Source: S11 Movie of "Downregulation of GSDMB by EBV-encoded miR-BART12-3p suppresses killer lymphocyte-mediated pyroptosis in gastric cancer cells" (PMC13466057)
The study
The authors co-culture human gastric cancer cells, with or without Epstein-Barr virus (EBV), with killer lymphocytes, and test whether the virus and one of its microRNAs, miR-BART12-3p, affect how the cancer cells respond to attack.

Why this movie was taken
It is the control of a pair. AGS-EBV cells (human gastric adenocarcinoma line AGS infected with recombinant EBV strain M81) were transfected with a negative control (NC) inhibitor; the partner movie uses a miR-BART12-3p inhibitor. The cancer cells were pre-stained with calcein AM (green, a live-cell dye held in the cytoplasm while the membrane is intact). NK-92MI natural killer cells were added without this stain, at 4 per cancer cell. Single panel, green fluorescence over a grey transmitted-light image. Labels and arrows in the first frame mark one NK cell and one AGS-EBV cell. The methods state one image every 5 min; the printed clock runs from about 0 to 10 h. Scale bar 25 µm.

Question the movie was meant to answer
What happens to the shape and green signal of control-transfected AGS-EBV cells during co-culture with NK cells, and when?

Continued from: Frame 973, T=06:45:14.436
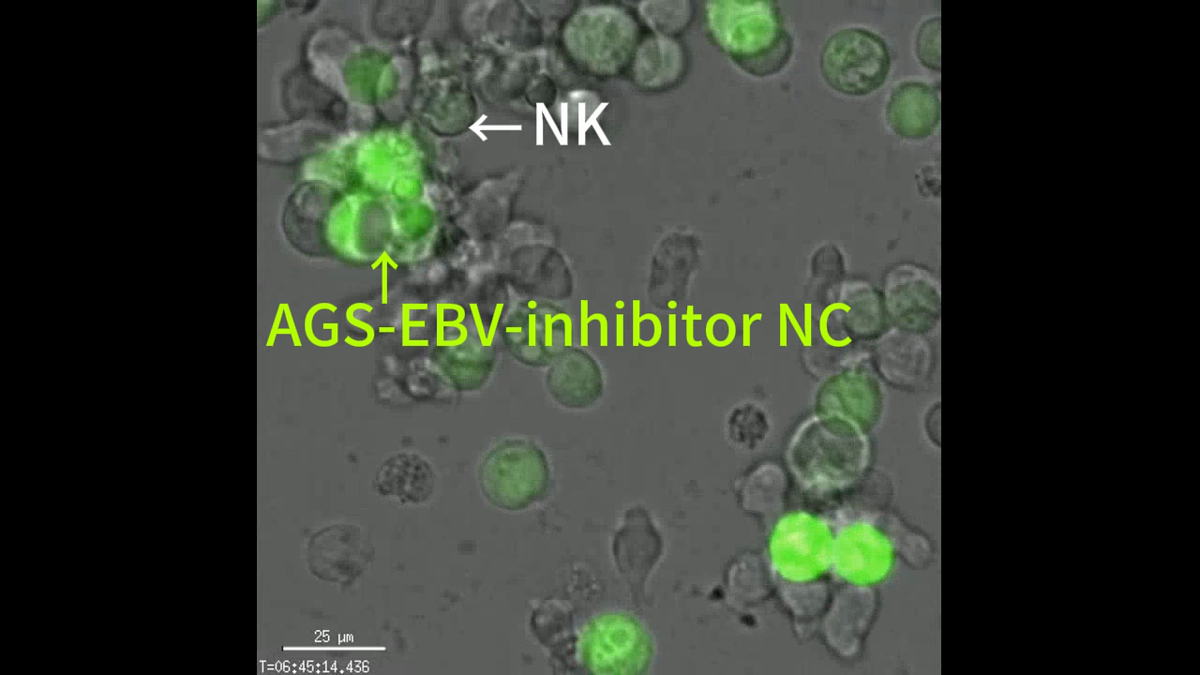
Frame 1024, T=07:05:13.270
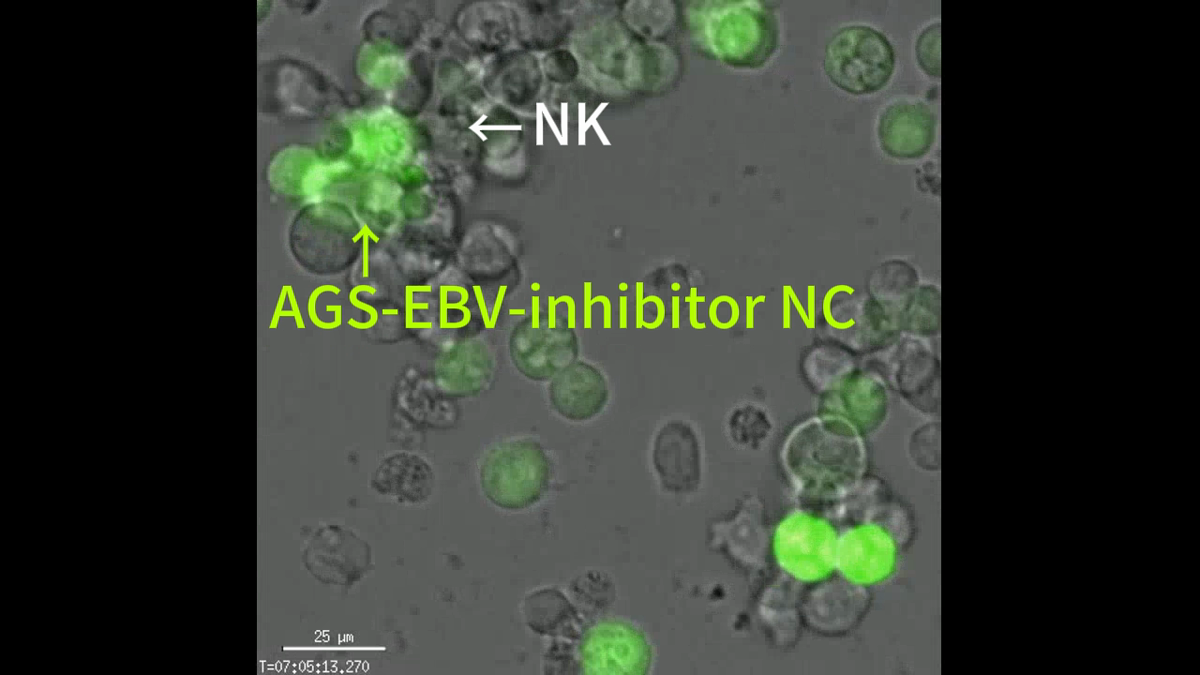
The marked AGS-EBV mass in the main aggregate is now losing its cell shape, a later stage of the blebbing seen earlier. The bright, crescent-shaped cell holds until about 6 h 50 min, then becomes angular, and by 7 h 05 min is an irregular bright remnant among paler rounded bodies. The large bleb at its side also dims at the last step. This fits cytoskeletal collapse, probably caspase-driven, with some membranes beginning to leak, although shifting overlap could contribute. Strong remaining calcein argues against complete rupture. A smooth, stained cell that had lain over the edge of the mass slides clear by 6 h 50 min, uncovering a smooth, unstained sphere about 16 µm across that has sat there since about 5 h 45 min. The sphere could be a swollen dead cell, but its identity is uncertain.

The swollen target above the paired cells reaches about 20 µm, clear and round. Its faint calcein is spread thinner but its total still does not drop, so its membrane has probably not ruptured.

NK-like cells still move freely: the tailed one crawls toward the pair, touches an unstained neighbour at 7 h, then backs off and rounds into an oval. The pair and the free target stay round and stained.

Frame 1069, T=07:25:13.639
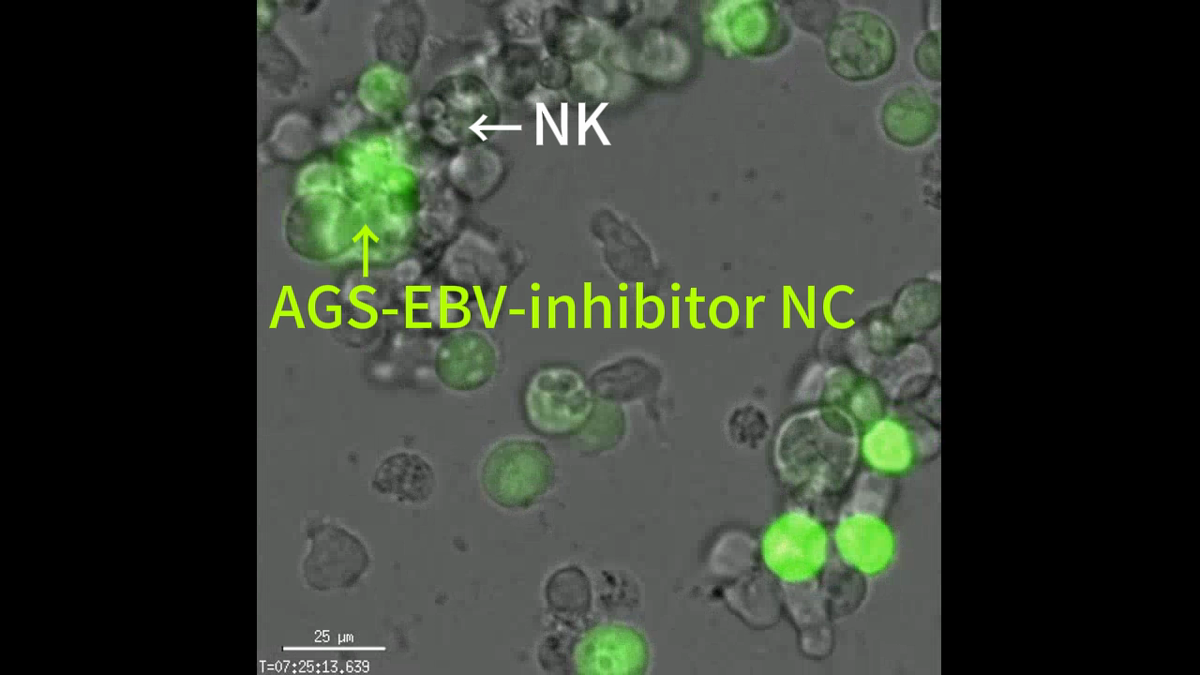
The marked dying AGS-EBV mass goes on losing its form but still holds much of its calcein, so death here remains drawn out. The angular remnant gives way to broad, rounded lobes, and from 7 h 10 min calcein signal appears over much of the smooth, unstained sphere. A stained cell or lobe sliding over the sphere is the likeliest reason, because a stained cell crossed the same sphere and left it clear between 6 h 15 and 6 h 50 min.

NK-like cells are meanwhile reaching new targets. The oval one grows a tail by 7 h 15 min, turns, and by 7 h 25 min presses against a target of the free group that is already riddled with large, calcein-free vacuoles yet still holds dye around them. Another elongated cell leaves the aggregate.

A bright target arrives beside the swollen target, possibly carried by attached cells. The paired targets separate while unstained cells stretch around them; all three stay smooth and stained. The NK arrow, fixed in place, touches a large, vacuolated, faintly stained cell, more likely a damaged target than an NK cell.

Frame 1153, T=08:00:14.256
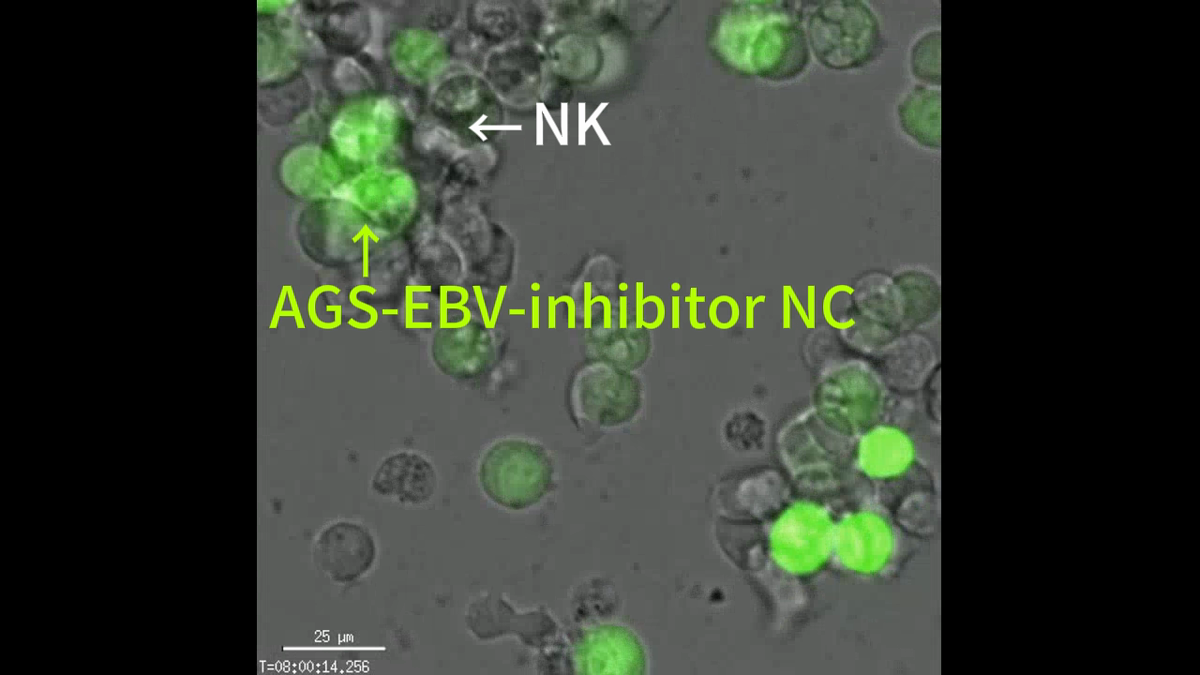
The dying AGS-EBV mass is separating into rounded, calcein-bearing bodies rather than rupturing outright. It stays lobed until about 7 h 45 min, then loosens. A small bright bead stands out at its edge by 7 h 50 min, and by 8 h two bright, mottled bodies and a smoother one lie beside a dim sphere. This fits fragmentation into membrane-sealed apoptotic bodies, although whole cells may also be untangling. Calcein over the dim sphere comes and goes, which again points to overlap.

The NK-like cell among the free targets crawls around a target's flank and underside from 7 h 30 min, and hugs it as a crescent by 8 h, probably probing for a synapse. A second unstained cell settles against the target above. Both targets keep dye.

The swollen target loses its round outline and looks creased where the newly arrived bright target and unstained cells crowd it. Squeezing of a soft, water-filled cell explains this; loss of turgor after rupture is possible, but faint calcein still marks its interior. The paired and isolated bright targets remain intact.

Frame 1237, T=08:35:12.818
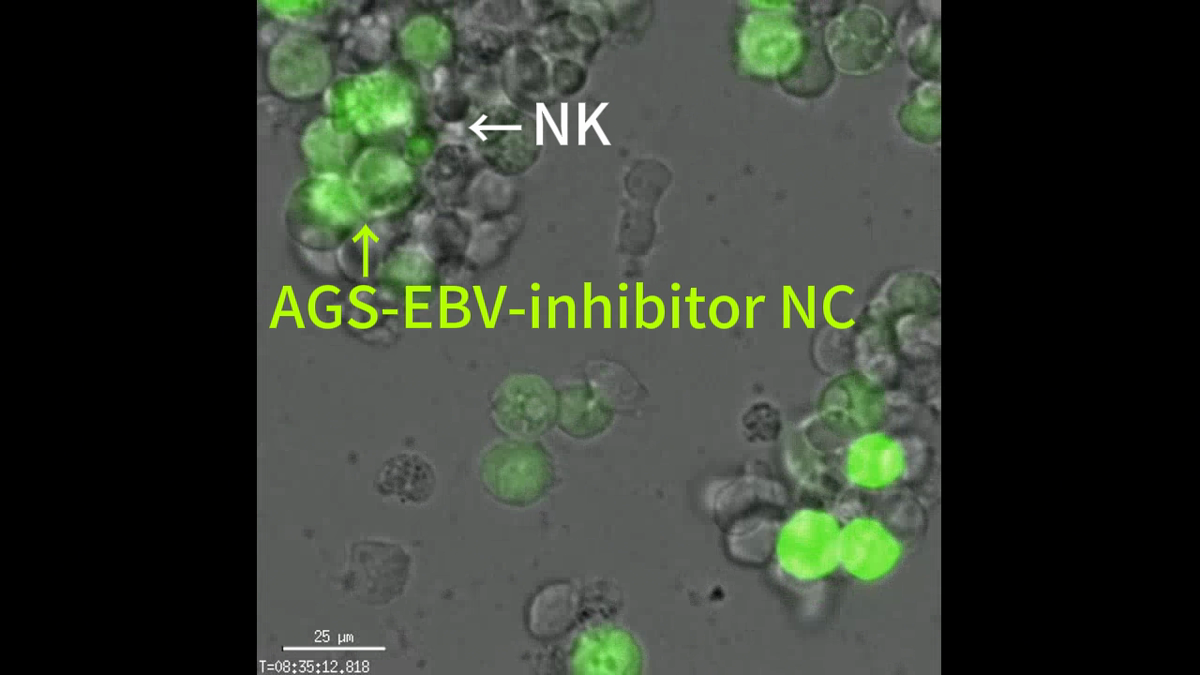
The dying AGS-EBV mass is still fragmenting slowly while keeping calcein in its pieces. It packs together by 8 h 15 min, then loosens. A small bead bulges from its side at 8 h 25 min, and by 8 h 35 min a similar bead, about 5 µm across, looks separate beside a knobbly, bright body. This fits a sealed apoptotic body pinching off. The middle body looks dimmer, perhaps leaking, though overlap keeps changing.

NK-like cells still attach without immediate lysis. The one hugging a free target stays on that pair as it moves against a third target by 8 h 10 min, perhaps towing it, then lies tail-outward on the smaller cell. The cell on the upper target lets go by 8 h 05 min. All three targets hold calcein, although one is vacuolated. Another free target is drawn to the main aggregate's edge.

A lone unstained cell stretches to a granular corpse at 8 h 25 min, then retracts, as a probing NK cell might. The brightest targets remain intact.

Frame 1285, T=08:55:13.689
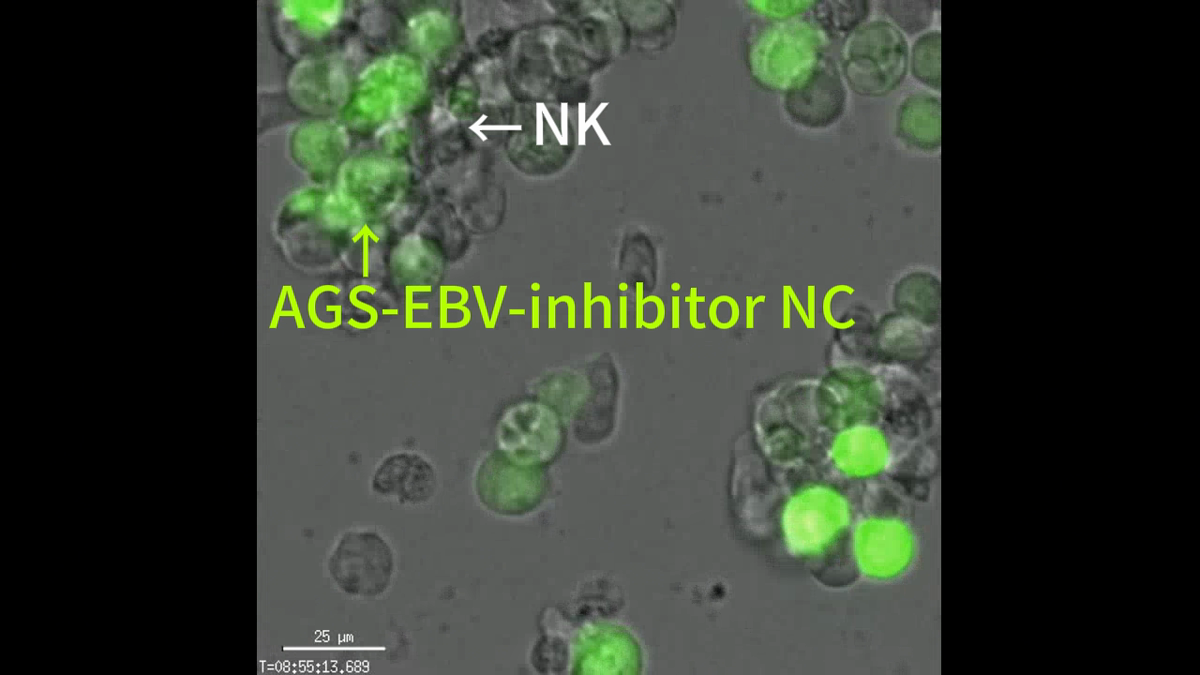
The NK-like cells are now working in between targets. Unstained cells beside the bright pair stretch, round up and spread again every few minutes; by 8 h 50 min one lies beneath the pair, and by 8 h 55 min the two targets have parted around it. Crawling NK cells probably wedged them apart, yet both stay smooth and strongly calcein-positive.

A moderately stained target above the knobbly mass starts to change. It had stayed round and smooth for hours, although unstained cells pressed on it from about 5 h 20 min; from 8 h 40 min its stain turns patchy and its outline blurs and roughens, with unstained cells close by. This may be the onset of blebbing, with focus as a smaller contributor.

In the free group, the NK-like cell swings from tail-outward to lying along the smaller target's flank. That target looks paler, through slight leakage or focus. The middle target's calcein-free vacuoles, present for hours before this NK-like cell arrived, stand out more sharply by 8 h 50 min; its cytoplasm keeps dye, so this is probably long-running stress rather than a response to the new contact.

A granular, faintly stained body now lies over the swollen target from 8 h 40 min, probably the corpse that vanished from nearby after 8 h 35 min. The dying main mass stays knobbly and stained; its bead shifts and dims, so complete pinching off remains unproven.

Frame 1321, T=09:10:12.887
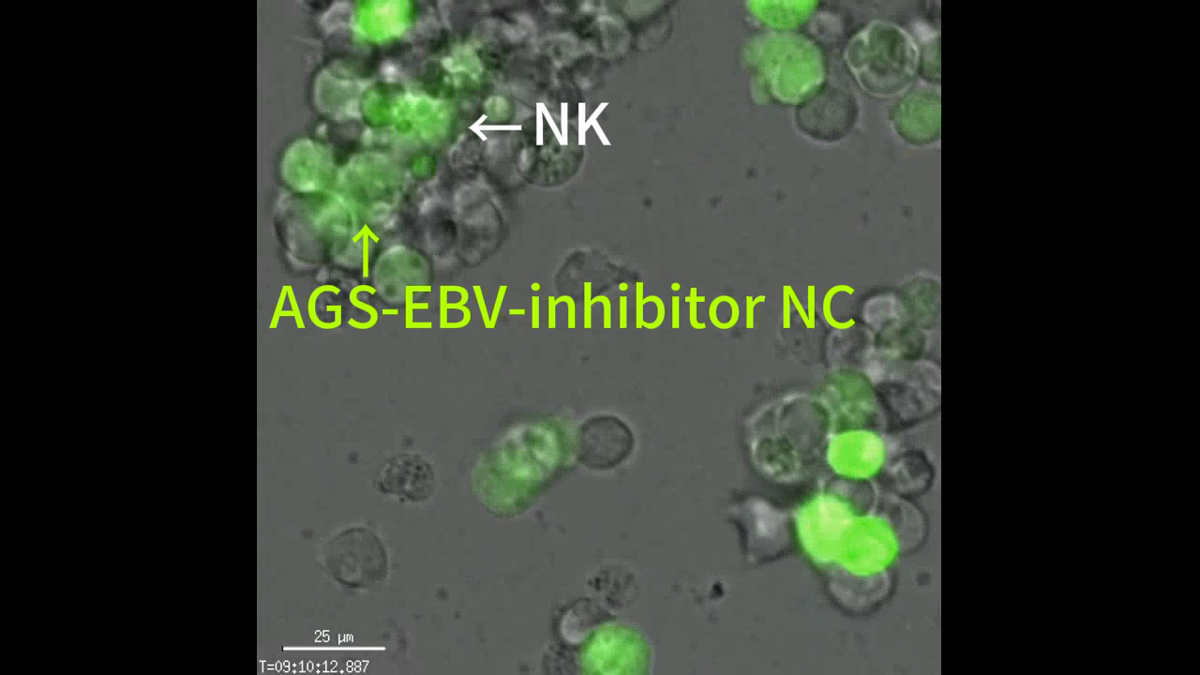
A control AGS-EBV target now breaks up quickly in the main aggregate. The moderately stained cell above the knobbly mass, smooth until 8 h 35 min and rough since 8 h 40 min, is a shrunken, knobbly body by 9 h, with round, dimmer bodies against it by 9 h 05 to 9 h 10 min. Its calcein per area falls by only about a quarter, so it comes apart with its membranes largely sealed. This fits apoptosis after granule delivery, because unstained cells had pressed on it for hours, but no single synapse can be tied to its death.

The free-group targets look disturbed while their attacker stays attached. The NK-like cell curls round the smaller target's end by 9 h, then rounds up against it by 9 h 05 min and holds there. The chain of targets draws into one compact mass, and the smaller target's smooth edge turns ragged; overlap and focus could mimic early blebbing, and retained calcein argues against rupture.

In the upper group across from the main aggregate, a bright target bulges at its side at 9 h 10 min. This may be a first bleb, though a single frame cannot establish it. Calcein-holding beads stay round while shifting relative to the knobbly mass, which strengthens the case for sealed apoptotic bodies.

The bright pair, parted at 8 h 55 min, comes together again and overlaps, so the wedging was temporary; both targets remain smooth and stained.

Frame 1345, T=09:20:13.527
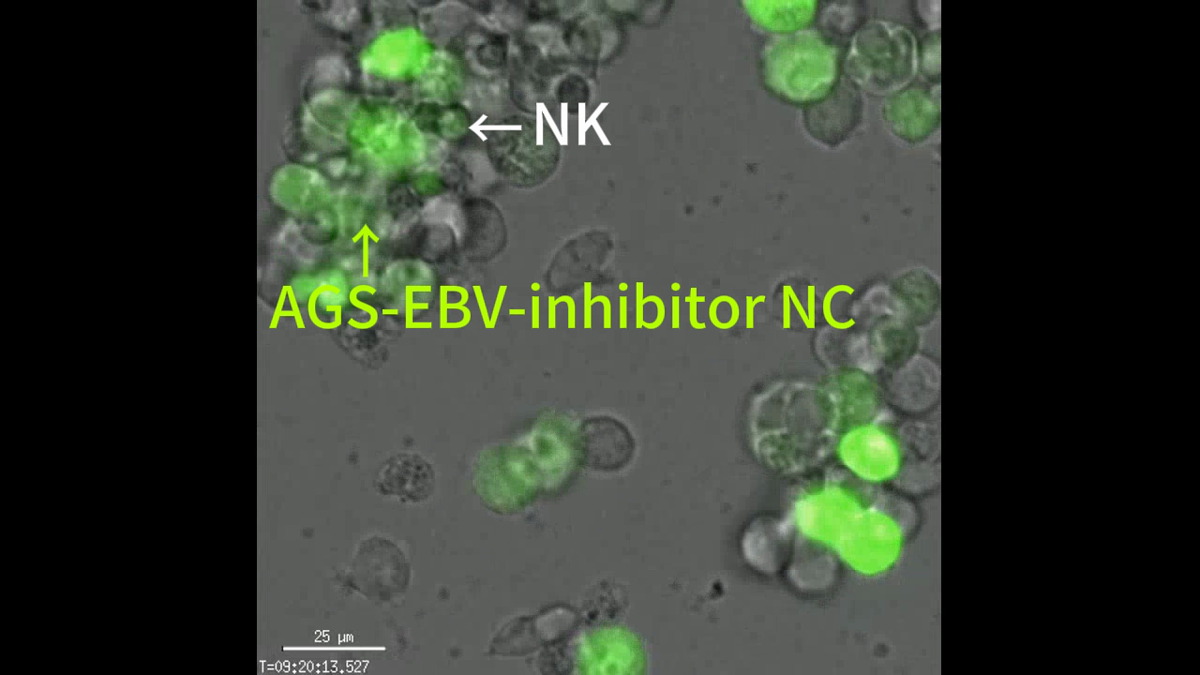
The dying AGS-EBV mass in the main aggregate is still being rearranged, and its calcein is becoming more uneven without a sudden loss. The target that broke up from 9 h stays a small, knobbly, stained body to 9 h 20 min, as the brightest target moves in against it. The body above the AGS-EBV arrow blurs and pales by 9 h 20 min while a brighter patch appears below it. Slow leakage is possible, but cells are sliding over one another, so redistribution explains this equally well. One bead is partly hidden or flattened, so its fate is unclear.

The bulge on the upper-group target is gone by 9 h 15 min and its outline is round again, so it was a retracted bleb or an overlapping neighbour, not the start of breakup.

In the free group, the compact mass resolves into distinct bodies, one with calcein ringing a clear vacuole. The rounded NK-like cell stays attached, and retained dye still argues against rupture.

The spiky neighbour of the bright pair rounds up, while an unstained cell lies stretched out beside the isolated target, consistent with NK crawling. Those bright targets remain intact.

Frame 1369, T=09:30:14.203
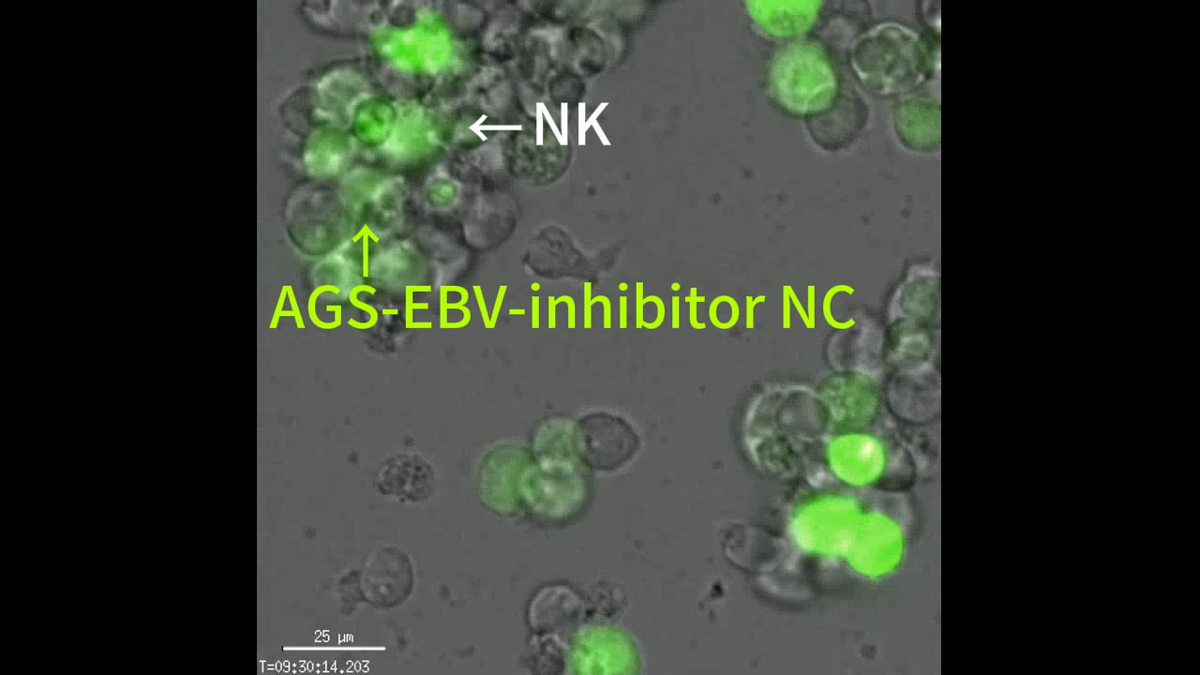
The dying AGS-EBV mass in the main aggregate is loosening into sealed, calcein-holding bodies. The bead whose fate was unclear at 9 h 20 min is a sharp-edged sphere, roughly 6 µm across, by 9 h 25 min and remains one at 9 h 30 min, which supports an apoptotic body with an intact membrane. A larger, vacuolated sphere also emerges beside the knobbly mass; it may be another fragment or a whole stressed cell. The brightest target above turns from fairly smooth to lumpy by 9 h 25 min and stays so. The target that broke up from 9 h was touching it at 9 h 20 min and can no longer be told apart, so some of the lumps are probably its remains, and blebbing of the brightest target itself is only possible.

In the free group, the three targets separate into smooth, stained spheres, so the ragged edge I noted at 9 h 10 min was probably overlap or focus, not early death. The attached NK-like cell becomes pointed but causes no rupture.

Elsewhere, an unstained cell grows a long tail, and those beneath the bright pair flatten and stretch, as crawling NK cells would. The pair remains intact.

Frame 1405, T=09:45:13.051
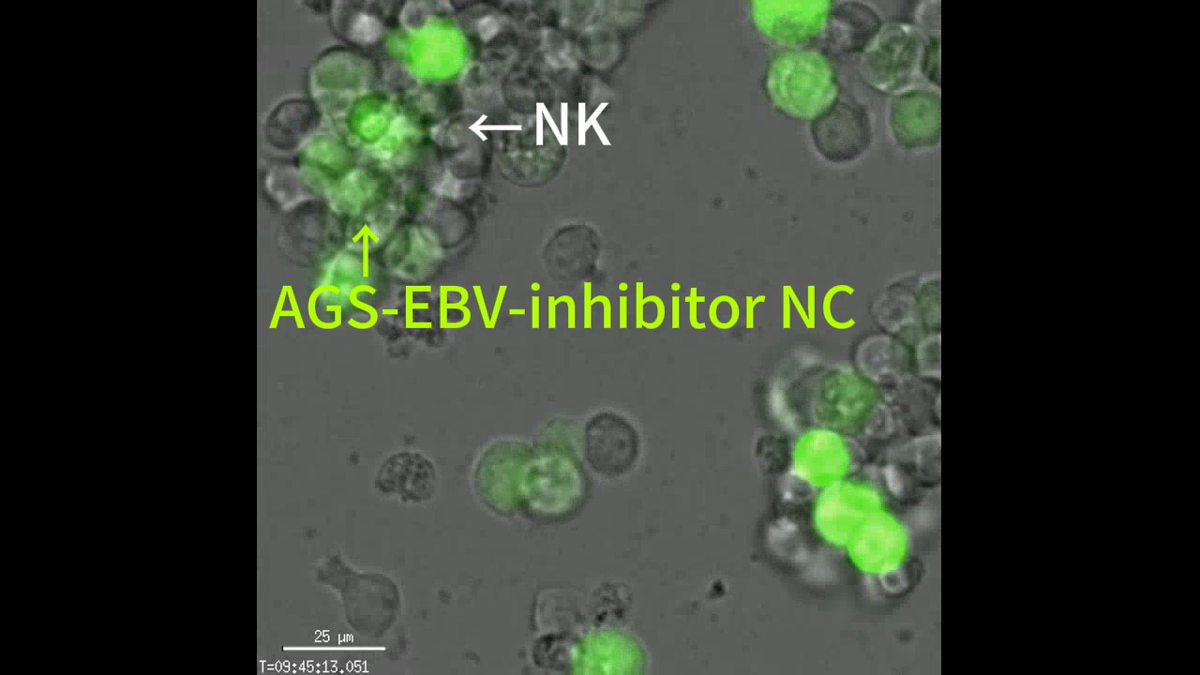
The brightest control AGS-EBV targets still withstand close contact at 9 h 45 min. The single target above the pair is squeezed into an angular, tapered shape by 9 h 40 min as unstained cells press around it, then rounds up against the pair. All three stay strongly calcein-positive, so this is reversible deformation, not blebbing or rupture.

The granular body that lay over the swollen target slides out beside it and now shows little dye, so it was probably a separate corpse whose stain came from the overlap.

In the main aggregate, the brightest upper target regains a mostly smooth outline with a dimmer side lobe, which weakens the case for blebbing there. The sealed bead blurs at 9 h 35 min and is gone by 9 h 45 min; it may have leaked or moved behind cells.

The NK-like cell in the free group rounds up, its contact loosening. The smaller target pales and blurs, through focus or slight leakage. Elsewhere, one crawling cell retracts its tail while another extends one.

